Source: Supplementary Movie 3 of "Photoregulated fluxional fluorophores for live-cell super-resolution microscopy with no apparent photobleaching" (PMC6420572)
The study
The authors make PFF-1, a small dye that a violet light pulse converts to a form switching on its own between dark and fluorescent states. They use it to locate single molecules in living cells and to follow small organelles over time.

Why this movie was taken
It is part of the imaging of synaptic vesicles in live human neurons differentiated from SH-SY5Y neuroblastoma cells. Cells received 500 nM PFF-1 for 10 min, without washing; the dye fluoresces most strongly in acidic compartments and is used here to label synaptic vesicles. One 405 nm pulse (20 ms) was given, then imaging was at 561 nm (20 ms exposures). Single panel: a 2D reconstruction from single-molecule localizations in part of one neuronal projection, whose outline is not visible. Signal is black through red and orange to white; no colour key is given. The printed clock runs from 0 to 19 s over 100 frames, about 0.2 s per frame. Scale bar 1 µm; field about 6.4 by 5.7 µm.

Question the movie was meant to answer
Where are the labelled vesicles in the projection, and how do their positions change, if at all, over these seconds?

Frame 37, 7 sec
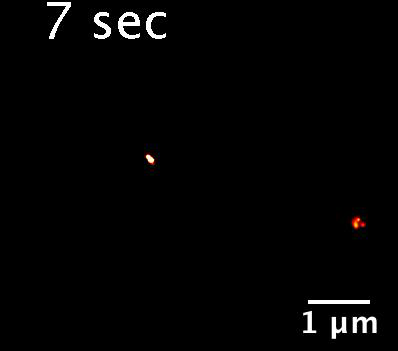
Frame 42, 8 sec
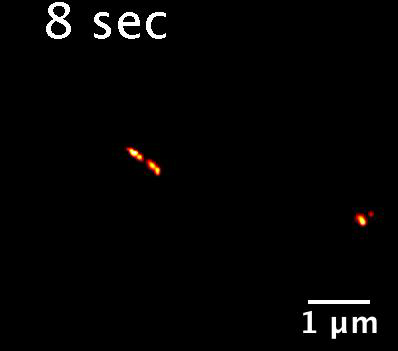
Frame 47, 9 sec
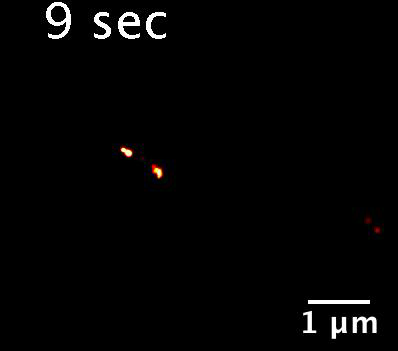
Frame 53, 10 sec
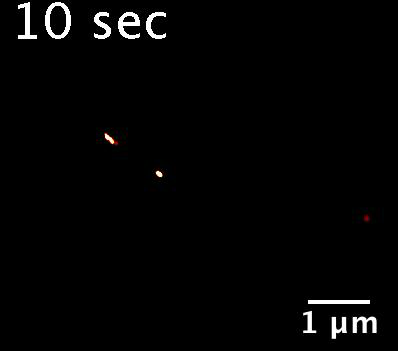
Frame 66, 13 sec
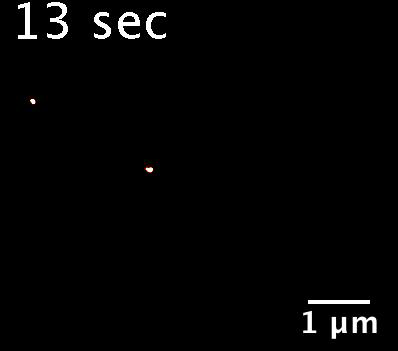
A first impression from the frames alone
Stretching, a thin bridge, a clean gap and end compaction: possible motor-driven tubulation and fission of one acidic organelle. Seen: one compact spot grows an inner tail (40), becomes a line of elongated beads (42-46), keeps sparse localizations in the gap (46, 51), then shows an empty gap with a compact inner end while the outer end departs (53-54). At 49-51 both ends are elongated although neither makes much net progress, so 'motion during accumulation' does not explain that shape well. Known: endosomes and lysosomes can be pulled into tubules by motors and cut. Inference: the sequence resembles stretching and scission as much as two vesicles parting. If so, the organelle is an endosome or lysosome, or a fused arrival, and not a pair of synaptic vesicles. My notes favoured two vesicles because of the final gap, but scission also ends in a gap.

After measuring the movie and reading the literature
Parting vesicles or a splitting organelle? Undecided
In one event, a spot in a neuron briefly becomes a beaded line and then two spots; evenly filled tubes fit poorly, but the movie cannot tell two small bodies moving apart, with overlapping light filling the gap, from one organelle pulled apart on a thin thread.

The test that would settle this, raw localizations at camera speed or a membrane marker, cannot be run on a rendered movie. The best substitute I could run did not separate the two main readings. What follows concerns one event.

Near the middle of the neurite a compact acidic spot becomes a beaded line and then two spots, one of which leaves. The first reader asked whether one organelle was drawn into a tubule and cut. The shape change is real in the rendered frames, with corrections. It is not steady: the line is 749 nm long at frame 43, 343 nm at 44 and 733 nm at 45. The gap does not open at 53: from frame 47 the middle holds 0-6% of the signal, with the centres 563 nm or more apart.

An evenly filled tubule fits poorly, since simulated ones keep their signal in the middle. Two bodies fitted as single molecules when close, and pooled over nine camera frames, give a middle that is filled when near and empties beyond about 550 nm, as seen. This bias towards the mutual centre is known (PMC8460687), and the authors concede emitter overlap. But two ends joined by a weak tether fit as well, and with motion perhaps better for frames 42-46.

Comparison events are mixed. In Movie 2 two bodies seen apart become joined by beads and then one spot. When V3 reaches H2 in the present movie there is no such bridge, so it is 1 of 2 approaches. Late in Movie 2 a beaded trail spans roughly 1.5 µm, beyond any optical overlap. Overlap is therefore not the only source of beads in these movies.

I put two parting bodies at about 55% and tethered fission at about 27%. Scission, motors and organelle identity are untested; Supplementary Fig. 18 shows FM1-43 co-staining in other images only.

The paper shows the departure in Fig. 5c as V3 leaving H2, without panels for most of the bridge. One loose end: H2's footprint is unchanged when V3 arrives but about 40% smaller after the departure, and the leaver is sharper than the arrival. The paper's single V3 is not demonstrated; a change of depth could produce the same measurements.

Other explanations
1. One organelle stretched and cut, with most dye at the ends and a thin tether (about 0.27). For: the tether simulation fits as well as two bodies; the line lies along the neurite; H2's footprint falls from about 70 to 41 px when the outer body leaves. Against: full reversal within 0.2 s at frame 44; middle nearly empty six frames before departure. No membrane label; motors not tested.
2. The same with an evenly filled tubule (about 0.03). Against: middle empties at 47 while the ends persist; simulated even tubes keep their signal central.
3. A third small body shuttling between the ends (about 0.08). For: three clusters in frame 43, faint beads at 48-51. Against: the frame-43 middle cluster lies at the mid-point, where overlap also predicts it.
4. Motion blur of one moving body alone (about 0.05): explains streaks at 20-22 and 53-55, not two persistent ends at 47-52.
5. Repeated frames or drift (about 0.02): no identical consecutive frames, and the right-hand spot stays at the field edge while H2 splits.

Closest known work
Nearest opened, biology: PMC6420572 (source): same event, read as one vesicle hopping; bridge not discussed. Nearest opened, mechanism of the beads: PMC8460687: overlapping emitters are 'incorrectly localised towards their mutual centre', usual in live-cell data, shown with ThunderSTORM; not parting vesicles. PMC5412567 (opened): endosomal tubule fission with a tubule marker in fibroblasts; different cell, marker and scale. PMC11188082 (abstract only): lysosomal tubules sorted into vesicles. Left as new: no mechanism; only the doubt whether the arriving and leaving V3 are the same body.

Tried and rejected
Withdrawn: 'middle holds 32-79% of signal' (window included the spot itself); 'Movie 2 cannot be explained by a real bridge' and 'clean gap through frame 24' (beads already lie in the gap at 23-24). Rejected: drawn signal as mass (saturated); first Movie 2 scale of 77 nm/px (clipped bar; corrected to 32); a check's Movie 2 split after frame 28 and its H1/V3 split at 6-13 (wrong spots). Static overlap as the whole account: fails for frames 42-46 and for the faint beads at 48-51. Spot shift at 36-41 as proof of centroid averaging: H2 alone makes a similar excursion at 5-11. The simulations use assumed photon counts and dye numbers and are not ThunderSTORM; a check has at most 14 simulated frames per condition.

